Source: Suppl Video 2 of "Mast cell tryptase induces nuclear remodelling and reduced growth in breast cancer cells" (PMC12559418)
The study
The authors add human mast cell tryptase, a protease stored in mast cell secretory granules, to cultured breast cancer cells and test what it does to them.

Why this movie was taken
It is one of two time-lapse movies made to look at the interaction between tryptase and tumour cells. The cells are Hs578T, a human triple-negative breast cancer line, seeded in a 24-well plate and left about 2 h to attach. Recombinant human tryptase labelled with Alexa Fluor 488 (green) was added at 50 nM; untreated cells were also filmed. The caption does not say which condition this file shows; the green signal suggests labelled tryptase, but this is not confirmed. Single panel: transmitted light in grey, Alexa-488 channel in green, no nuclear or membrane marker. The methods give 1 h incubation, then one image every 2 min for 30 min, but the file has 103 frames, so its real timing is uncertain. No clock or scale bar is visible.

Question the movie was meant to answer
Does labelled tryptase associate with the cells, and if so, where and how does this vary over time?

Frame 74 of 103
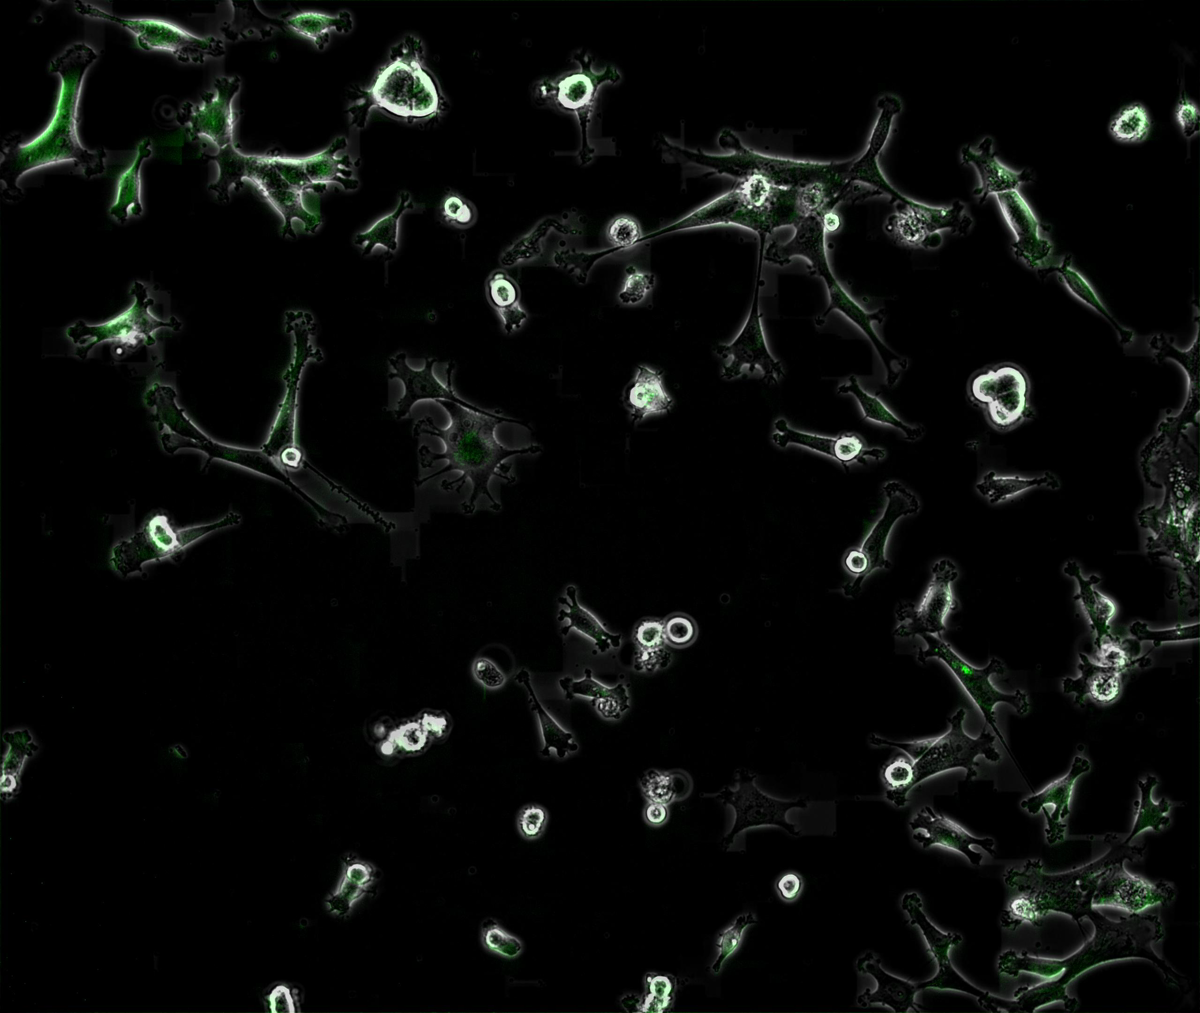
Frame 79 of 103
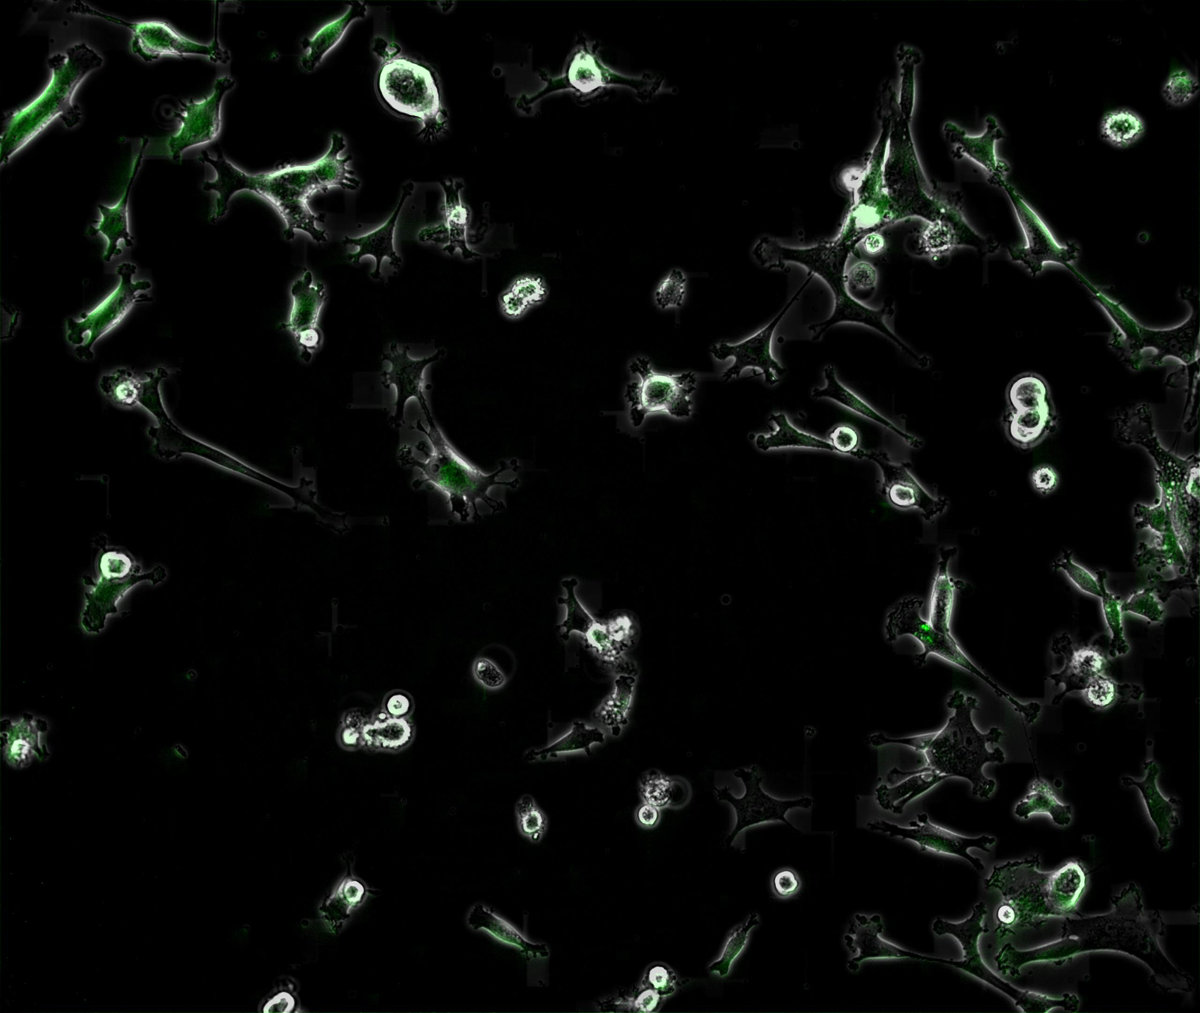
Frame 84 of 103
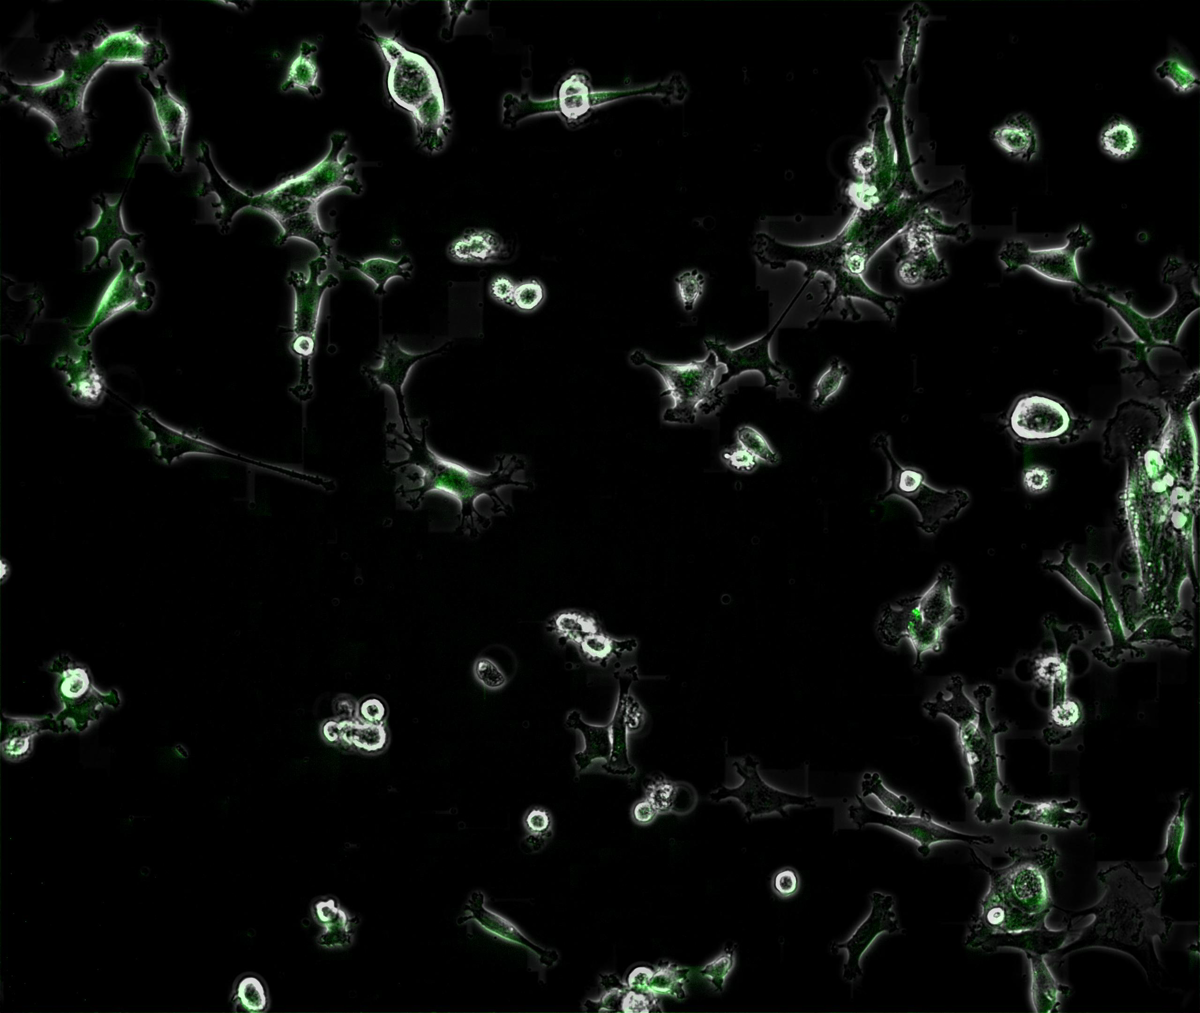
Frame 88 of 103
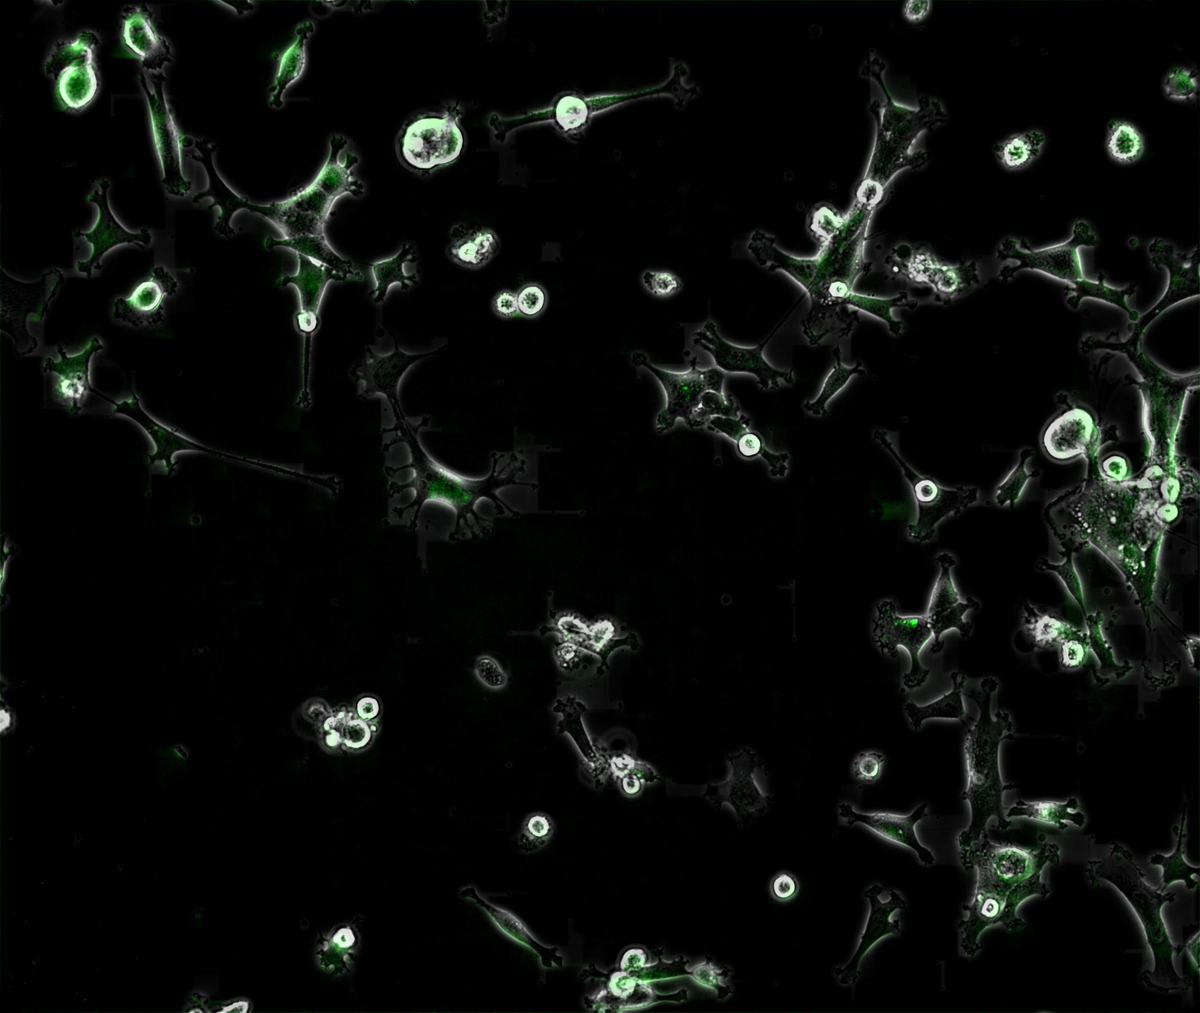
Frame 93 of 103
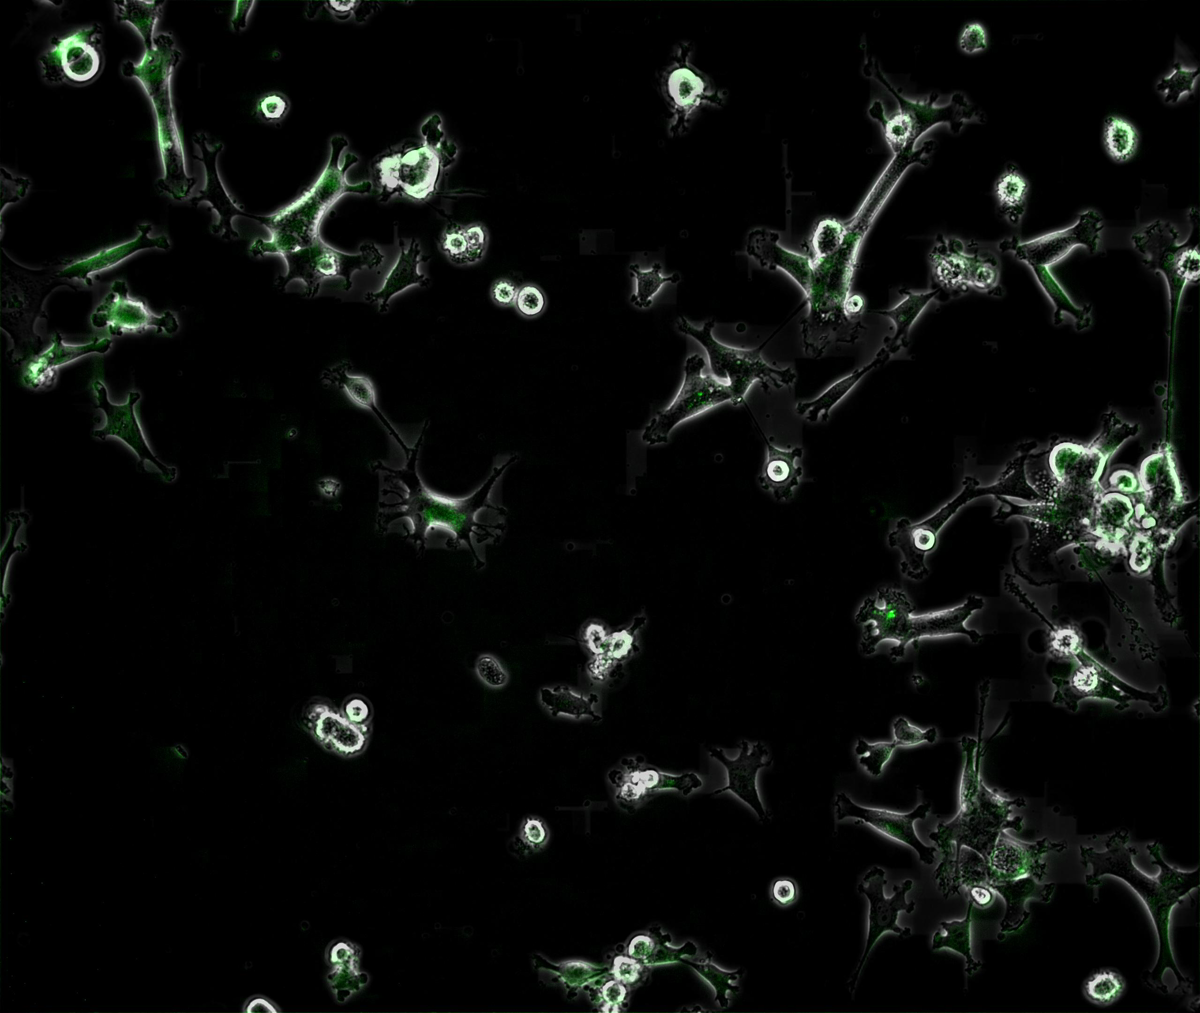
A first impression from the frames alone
A second cell develops discrete Alexa 488 puncta after re-spreading. The notes name only the lower-right cell as a punctate uptake candidate. This rounded cell shows mainly diffuse signal at frames 73-79. It flattens by frames 82-85, shows several small bright puncta near its middle at frames 88-93, and keeps a tight group of them at frames 97-100 as it elongates. Its outline is followable because few neighbours are near, although it touches branched cells. If tryptase is present, delivery of surface label into endosomes during or after re-spreading would fit. Thinning that unmasks pre-existing puncta, surface aggregates, or autofluorescent lysosomes would also fit. A second cell makes one stray aggregate a weaker general explanation for the puncta.

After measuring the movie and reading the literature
Green spots were there before the cell re-spread
In one breast cancer cell, bright green spots thought to appear after the cell flattened were already faintly present before and while it rounded up, and they brightened gradually rather than at the moment of flattening.

What cannot be tested comes first. There is no z-stack, quenching, organelle marker or unlabelled green control; Suppl Video 1 has no green channel. Whether these spots are internal or contain tryptase is therefore unknown. The evidence is one followed cell and one comparison cell.

The first reader proposed that a second Hs578T cell acquires discrete Alexa-488 puncta after re-spreading. The late spots are real, but the timing is not. The cell was already elongated or tailed from about frame 60, rounded at 72-76, kept a round body with protrusions at 77-82, flattened at 83-92 and elongated at 93-102. Small foci are visible at 60-71, and strong ones at 72-73, before re-spreading. This meets the reader's own refutation criterion, although individual spots cannot be matched between frames.

Spot number is similar in the two spread phases (3.7 per frame, then about 4.5), and summed green is the same, about 15,500. What rises is brightness of the brightest pixels, from 63 to 115. If re-spreading were the trigger there should be a step. A linear trend fits the spread frames better on both measures, and the step term turns negative when both are included. A second cell that rounded and re-spread at frames 53-57 gained no bright spot group (0 of 1).

Does roundness merely hide spots? Partly. With the trend included, the share of green in the brightest 5% of pixels is lower when the cell is round. Peak brightness is not, and it actually rose as rounding began, from 63 to 89. Contrast drops at frame 103, when probably the same cell rounds again, but that is one frame. A blur of 1.5-2 pixels imitates frames 77-82, whereas overlay clipping does not; focus itself was not measured.

The best reading is gradual brightening or concentration of spots that were already there, with cell shape altering how sharply they show. The cause is inferred. Vesicle maturation would fit, and so would surface aggregates or lysosomal autofluorescence.

The paper already reports time-dependent binding and uptake and shows granular green in Fig. 3A; no puncta count or shape link was found in the figures and passages opened. Dynamin-sensitive tryptase uptake is known in melanoma, and shape-dependent exosome distribution in BT-549 cells. What remains is one more cell with green puncta, consistent with the reported uptake but not proof of it. The proposed switch at re-spreading does not survive.

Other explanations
1. Re-spreading triggers delivery of surface label to endosomes: 0.05 as the main cause. For: peaks higher after frame 85. Against: spots predate rounding, trend beats step, step term negative, total unchanged, 0 of 1 further event.
2. Pure unmasking by thinning of an unchanged spot set: 0.15. For: lower brightest-5% share when round, blur model. Against: top-20 115 v 63 between two spread phases; high peaks at 72-76. Elongation may narrow the cell and pack spots, which was not separated.
3. Surface aggregates: 0.1. Not excluded; no z or quench.
4. Autofluorescent lysosomes: 0.15. Not excluded; Video 1 has no green channel. Whole-field green rises sixfold, 0.42 to 2.52, which suits added label but does not identify these spots.
5. Phase granules coloured by the overlay: 0.03. Green tophat v local phase correlation -0.07 to -0.22.
6. Codec or clipping creating the spots: 0.03. Colour is blocky, but spots persist 15+ frames on a nearly empty background.
Rivals 3 and 4 concern what the spots are, and can coexist with the best explanation.

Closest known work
Nearest opened: PMC12559418 (source): same cells and label, time-dependent binding and uptake. Left as new: only that 1 cell's spots predate rounding and brighten gradually.
PMC6736983 (opened): endocytic tryptase uptake in melanoma cells, blocked by Dynasore; fixed-cell antibody staining, no rounding series in the passages read.
PMC3167827 (opened): in BT-549 breast cancer cells CD63-GFP exosomes are perinuclear when spread and at the surface when round. Same: vesicle pattern follows shape. Differs: exosomes, EDTA detachment, no tryptase.
PMC3924242 (abstract only): clathrin endocytosis stops in early mitosis; relevant only if this rounding were mitotic, which is not shown.

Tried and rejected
Step at re-spreading: rejected against a trend. General rule that re-spreading reveals spots: second cell negative. Rounding lowers peak brightness: not supported. Repeated frames: none, no consecutive difference below 0.2. Clipping in white phase areas: insufficient in frames 77-81. Phase granules tinted green: rejected. Field-wide spot rise 2 to 85: not used as evidence, since the gallery is dominated by bright edges and streaks and it is not normalised to cell number. Tracing before about frame 56: identity uncertain in a multicell chain. Video 1 as green-negative control: impossible.

